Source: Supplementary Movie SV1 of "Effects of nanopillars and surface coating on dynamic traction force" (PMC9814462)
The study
The authors make silicone (PDMS) surfaces with different topography or coating, film MC3T3-E1 mouse osteoblastic cells migrating on them, and separately use bendable micropost arrays to measure the forces cells exert.

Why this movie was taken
To compare cell behaviour on four surfaces, shown as labelled panels: (a) flat PDMS, the untreated control; (b) PDMS with nanopillars (about 220 nm wide, 500 nm tall, 280 nm apart); (c) PDMS coated with 20 nm silicon oxide; (d) PDMS coated with 20 nm titanium oxide. These appear to be the continuous surfaces without microposts and without fibronectin coating, though the movie caption does not say so. Transmitted-light greyscale images, no fluorescent marker; 20x objective, 37 °C. Cells were seeded and left 6 h to attach, then filmed at 5 min per frame for 16 h. No clock is printed. Scale bars 20 µm. The caption text under the panels is part of the file.

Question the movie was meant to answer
Do the shape and movement of the cells over time differ between the four surfaces, and if so, how?

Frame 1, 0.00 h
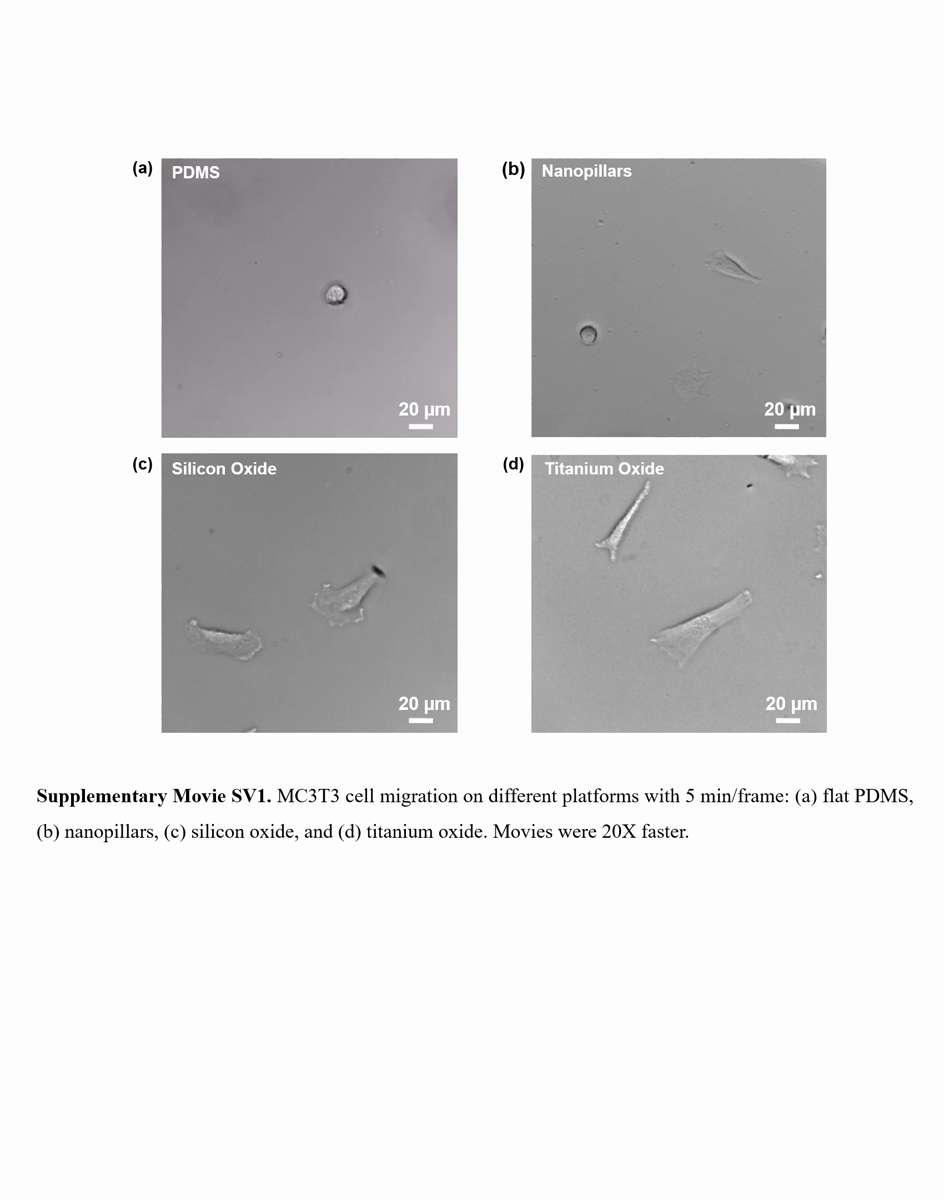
MC3T3-E1 cells are mouse pre-osteoblasts that crawl by coupling their actin cytoskeleton to the surface. In adherent cells like these, integrins bind proteins adsorbed from the medium or secreted by the cell, and clustered integrins mature into focal adhesions. Actin polymerization pushes out a lamellipodium, while myosin II pulls on the adhesions and retracts the rear. The experiment changes the first step, what the integrins can grip: bare PDMS is hydrophobic and usually supports adhesion poorly, nanopillars break up the contact area, and thin oxides probably offer a more wettable surface that holds adhesive proteins better.

After 6 h of attachment, the cells already differ. The lone cell on flat PDMS is still a ball under 20 µm across, with no visible protrusion. The nanopillar cells are mixed: one round, one small and tapered, and one so thinly spread that it barely shows contrast. Both central silicon oxide cells have spread, with ruffled, lamella-like margins. On titanium oxide, cells are elongated and polarized; the largest, roughly 100 µm long, fans out at one end and narrows at the other, suggesting a front and a tail, though direction needs later frames.

With so few cells, this is only suggestive: a round cell could also be dividing or dying.

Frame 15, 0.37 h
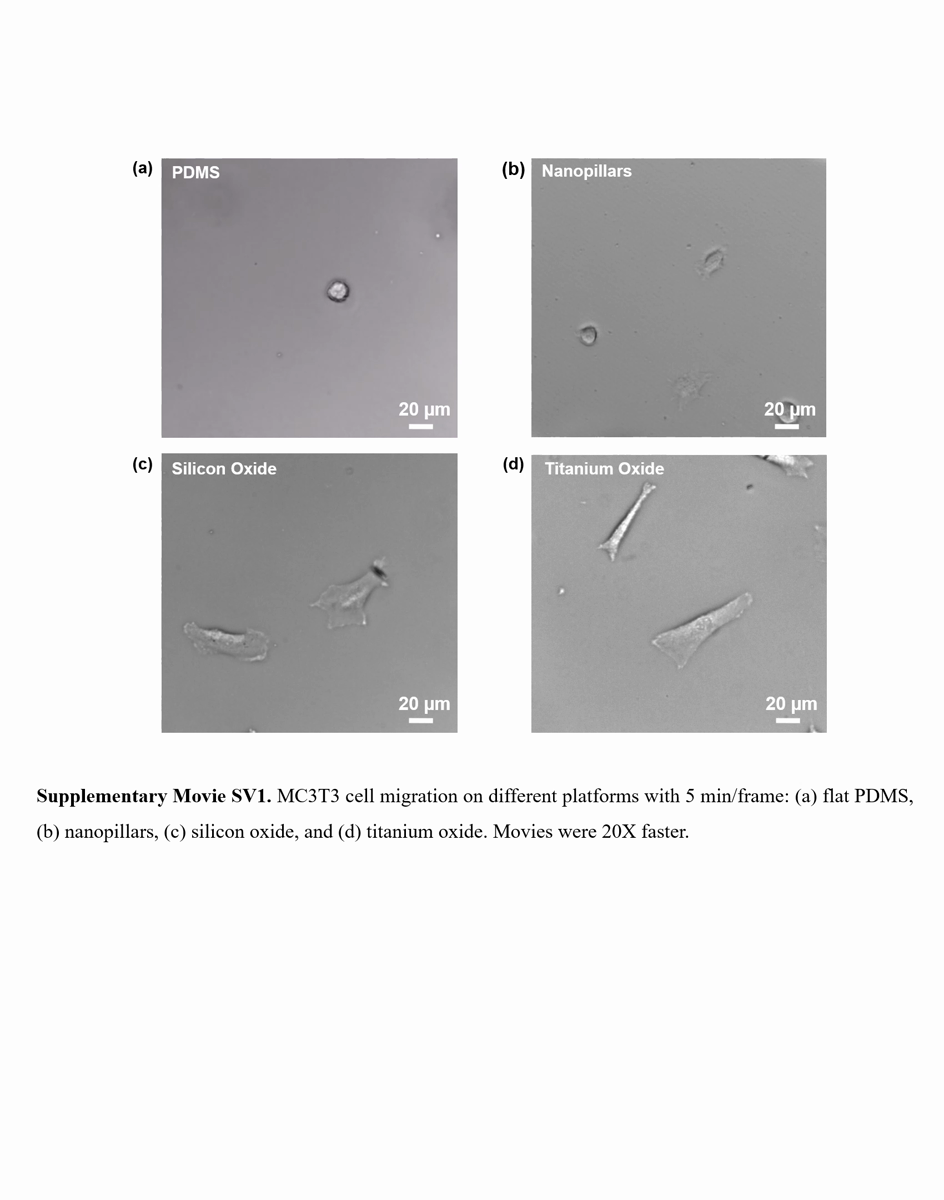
The fastest change is a detachment on nanopillars: the tapered cell loses its thin tail within the first 8 min and shortens from roughly 50 µm to 25 µm, then keeps a compact body with small, shifting protrusions. Recoil this quick fits myosin II tension breaking a weak rear adhesion, perhaps because the pillars limit adhesion size, though neither is visible here. The body ends up only slightly displaced, so this is not yet clear migration.

On silicon oxide, cells remodel their edges in place. One lengthens slightly; the other trades its ruffled margin for inward-curved edges between pointed corners, the shape expected when contractile cortex pulls between anchored points. By 0.37 h its narrow end also pushes out small protrusions, so that end is not simply a passive tail.

Titanium oxide cells hold their elongated shapes and positions, so polarity has not become travel in 22 min. The flat PDMS cell remains round, without spreading.

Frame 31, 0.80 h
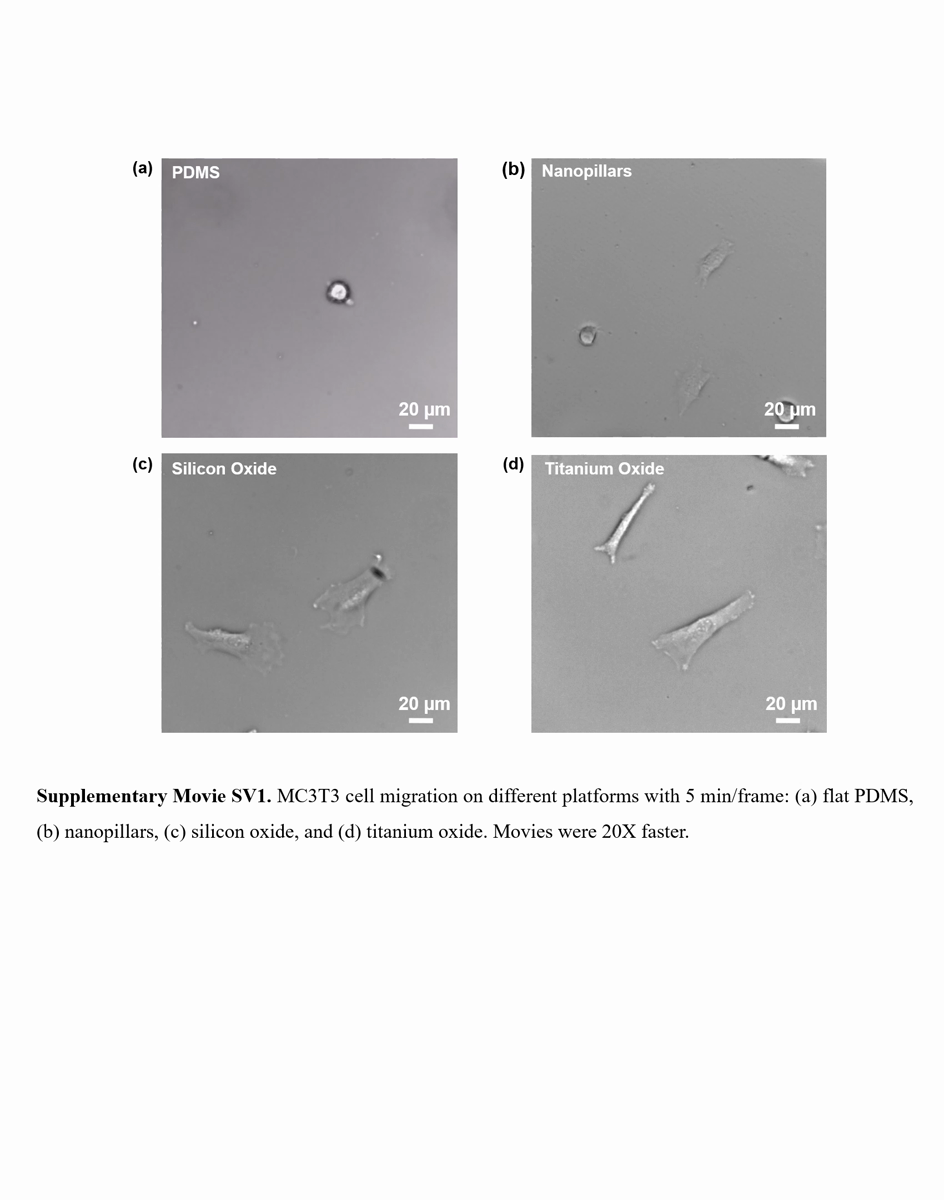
The clearest new behaviour is on silicon oxide, where the left cell polarizes. Its right end spreads into a broad, thin fan and advances roughly 15 µm while the opposite narrow end stays put. This fits actin-driven lamellipodial extension on adhesions that hold, with rear release lagging, so the cell is stretching more than travelling. Its neighbour replaces the pointed corners with a ragged, thin margin, so the contractile shape I described was temporary.

On nanopillars, the cell that recoiled re-extends to about 40 µm, so losing its tail did not stop it from spreading again. The thinly spread cell also narrows into a spindle. These cells can therefore grip and polarize, though the round one does not.

The flat PDMS cell stays round, with small knobs appearing at its edge; these may be blebs, which cortical tension can drive without firm adhesion, but attached debris or early death is possible. Titanium oxide cells remain anchored, with only modest reshaping at their broader ends.

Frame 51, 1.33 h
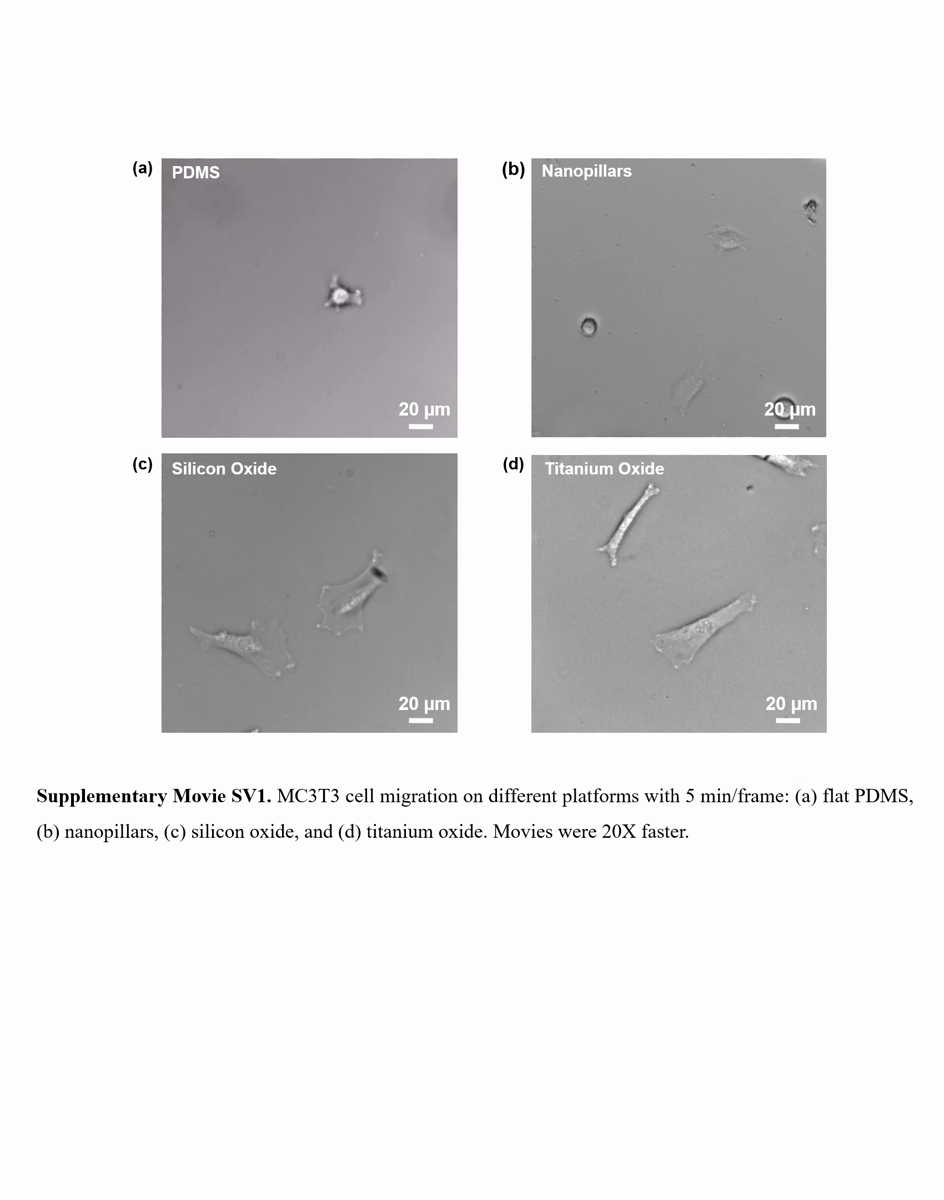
The flat PDMS cell has begun to spread. It stays round until about 1.07 h, then pushes out one protrusion to the right by 1.15 h, and by 1.33 h has several broad-tipped arms around a still-rounded body. This makes the dying-cell reading I raised much less likely. Probably enough secreted or adsorbed matrix has built up for integrins to hold actin-driven protrusions, although completion of division or a late start could also explain the delay.

On nanopillars, the upper cell shifts roughly 15–20 µm and turns while shortening, so it now relocates rather than only changing shape; the round cell still does not spread. The different-looking cells near 0.88 h belong to an out-of-sequence image of this panel, not to a response.

On silicon oxide, the left cell's fan gains pointed corners and inward-curved edges as its narrow end advances only a few micrometres, consistent with contraction between adhesions before rear release. Titanium oxide cells reshape their edges but remain anchored.

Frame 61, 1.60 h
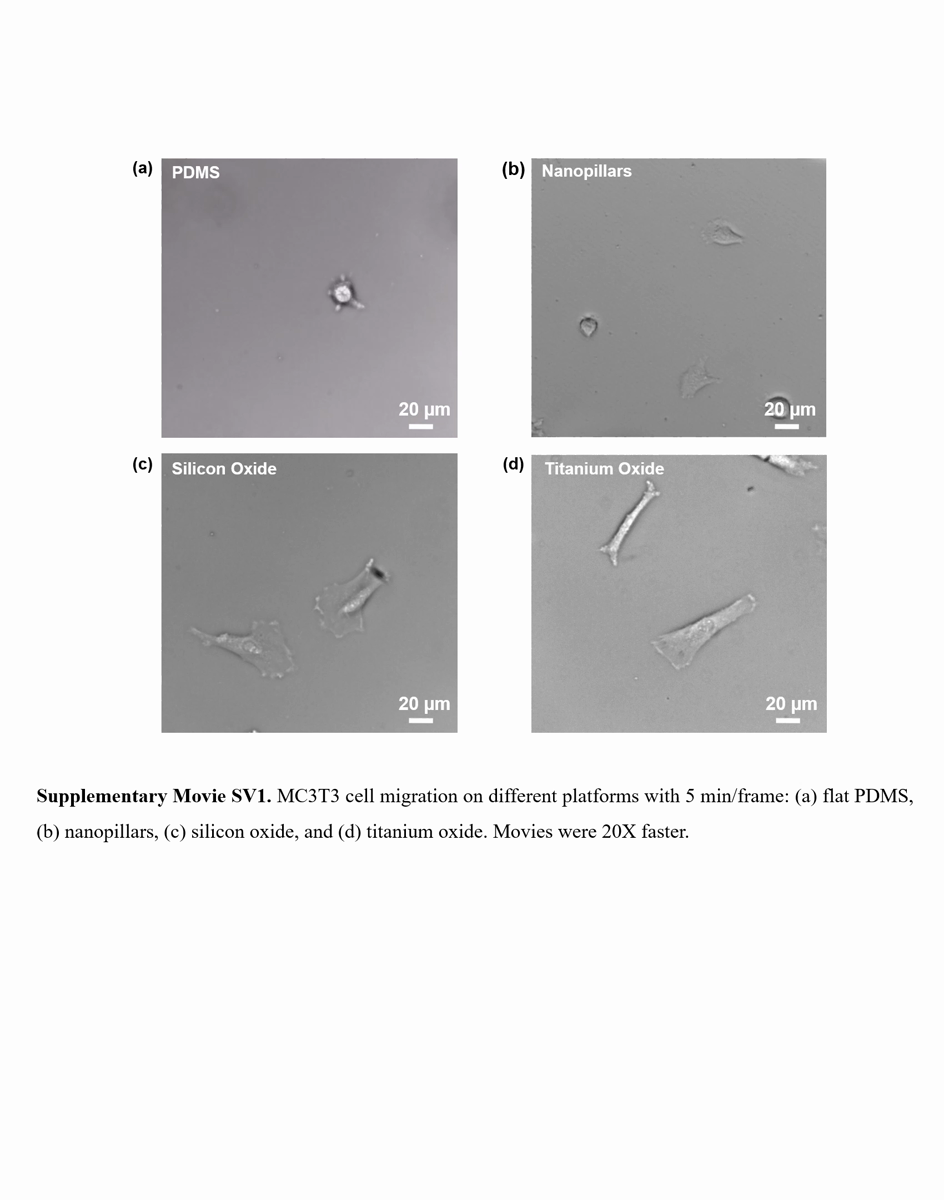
The lower nanopillar cell gives up one axis and builds another. Its spindle loses the long lower tail and becomes a compact oval by 1.47 h, then by 1.60 h it has drawn out a pointed process to one side. Rear release followed by new actin-driven protrusion would do this; adhesions weak enough to let go easily may make repolarization quick, though they cannot be seen here. The upper cell reshapes into a teardrop with a broad, thin end. The round cell first departs from a circle at 1.60 h, with a small point that could be early spreading.

The flat PDMS cell fails to consolidate its spreading: its broad-tipped arms break up into shifting lobes and then a few thin spikes around a still-rounded body. Protrusion works, but its attachments probably do not mature.

On silicon oxide, the left fan rebuilds a scalloped margin without net advance, while its neighbour's narrow tip shortens by several micrometres. Titanium oxide cells stay anchored, reshaping only their ends.

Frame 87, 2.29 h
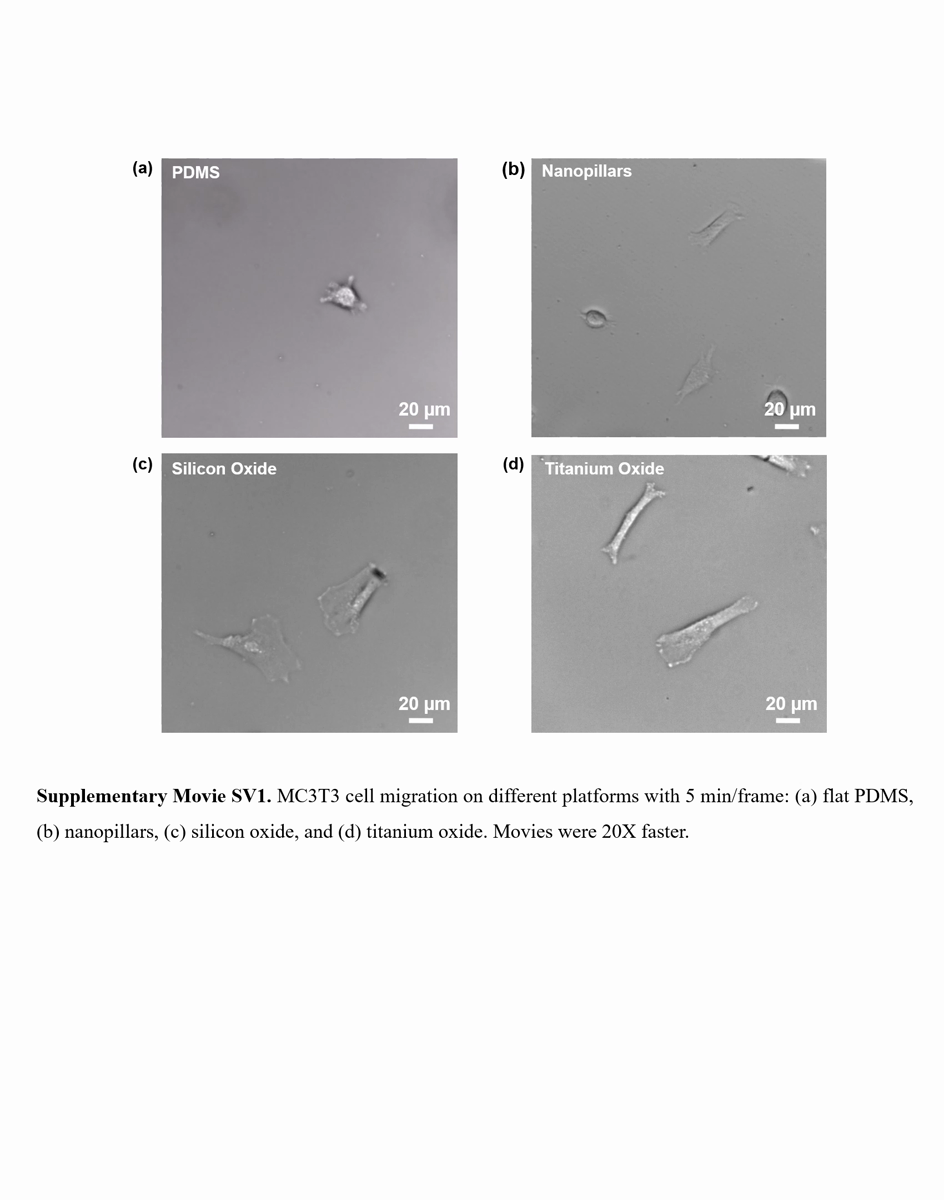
On flat PDMS, the cell finally begins to turn protrusion into spreading. It keeps a round body until about 1.84 h, then pulls out along one arm by 1.95 h, and by 2.29 h its body is angular with several short arms. Body flattening implies arms that hold against contractile tension, so my suggestion that its attachments fail to mature now looks too strong; the gain is slow and patchy rather than absent.

Nanopillar cells again change shape most. The upper one rounds into a compact form at 1.71 h, then extends into a slim spindle by 1.95 h and keeps it. The lower one exchanges its side process for a spindle roughly 50 µm long. The round cell becomes oval with fine processes on both sides, which probably means early adhesion. The different arrangement near 1.8 h is another out-of-sequence image, so it says nothing about these cells at that time.

On silicon oxide, the left cell's fan becomes angular with only a few micrometres' advance, while its neighbour's margin smooths and narrows. The large titanium oxide cell rounds its broad end and slims its neck, still anchored.

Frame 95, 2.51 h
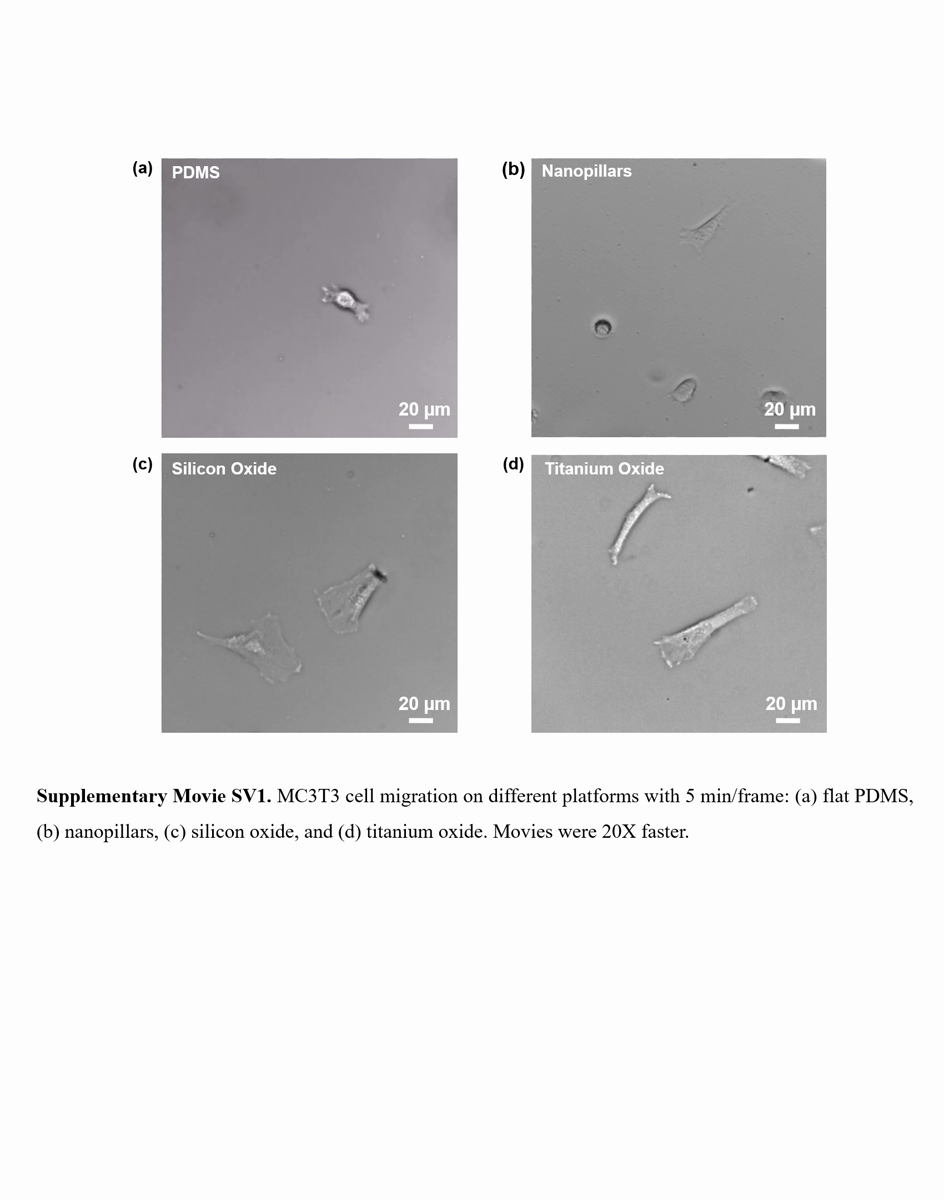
Adhesion on nanopillars proves reversible, as two cells lose their hold. The round cell extends its side processes further by 2.32 h, then withdraws them and is a compact ball by 2.43 h, shifted roughly 10 µm; the early adhesion I inferred was therefore transient. The lower cell stays a spindle until 2.43 h, then collapses into a roughly 20 µm oval near its former lower end by 2.51 h. Collapse within about 5 min fits myosin II contraction overcoming weak attachments, although mitotic rounding could look similar so far. The upper cell stays spread, broadening one end above a thin trailing process, now a clearer front and tail.

On flat PDMS, the body rounds up again while two opposed arms persist, spanning about 40 µm. Spreading has become bipolar, but the body flattening I noted did not last.

The oxide cells stay anchored. On silicon oxide, fan margins shift by only a few micrometres; on titanium oxide, the large cell's broad end becomes angular and the upper cell's lower foot narrows, suggesting tension between adhesions that hold.

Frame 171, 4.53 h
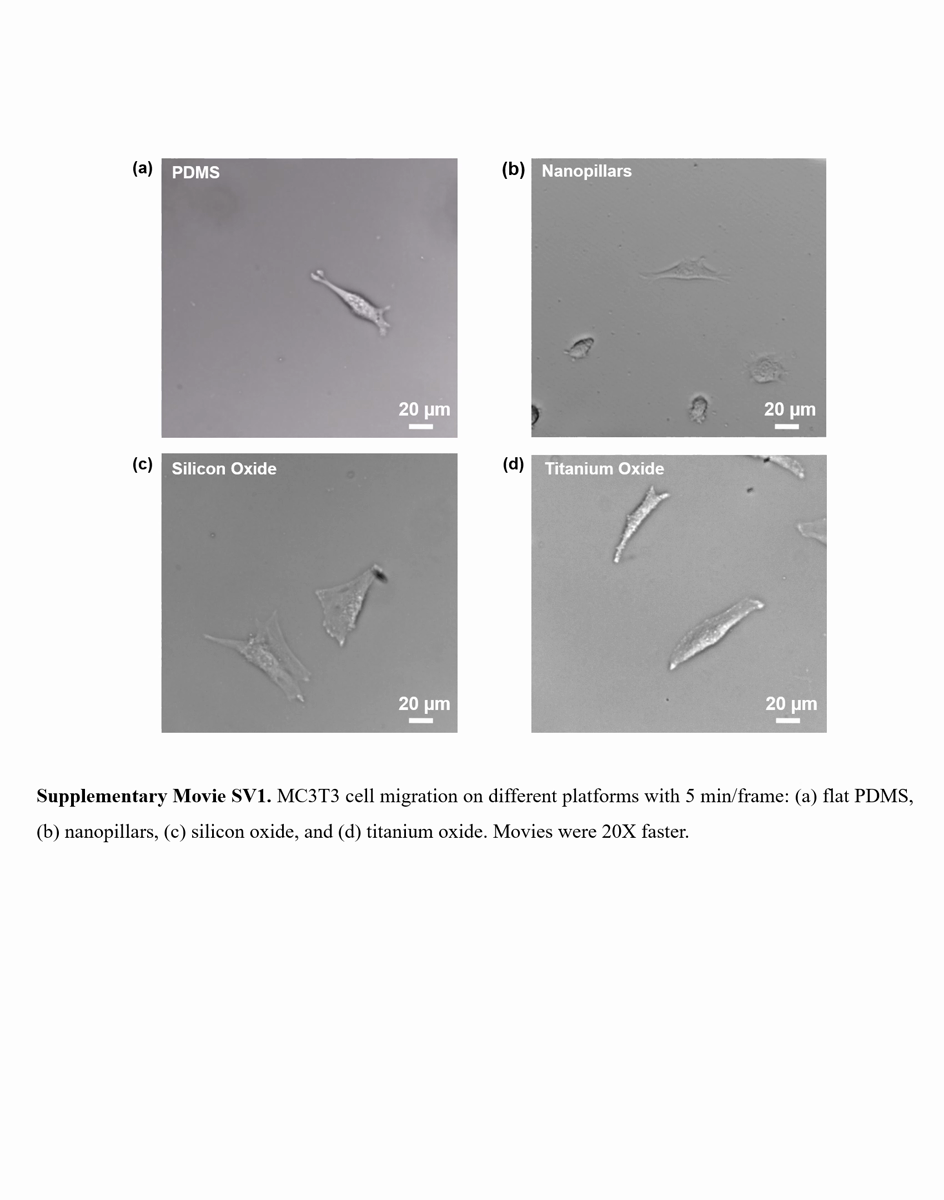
On flat PDMS, the cell finally holds its spreading. Its body flattens from 2.85 h, and by 4.53 h it is a spindle about 80 µm long, with both ends farther out. Probably its bipolar adhesions have become strong enough to bear contractile tension; the cell stretches more than it travels.

Nanopillar cells move most but hold shape least. The upper one contracts, then re-extends along a new axis, its body displaced roughly 40 µm. The round cell alternately extends and withdraws processes while shifting about 25 µm. The lower cell re-spreads by 2.85 h without dividing, making mitotic rounding unlikely, then collapses again between 4.19 and 4.53 h. Easily released adhesions would explain both the mobility and the collapses.

On silicon oxide, the left cell's fan splits into two arms around a deep cleft, as if lamella retracted between adhesions that held. On titanium oxide, the large cell's broad end narrows until both ends are pointed, so its presumed front was not stable; it shifts only about 5–10 µm.

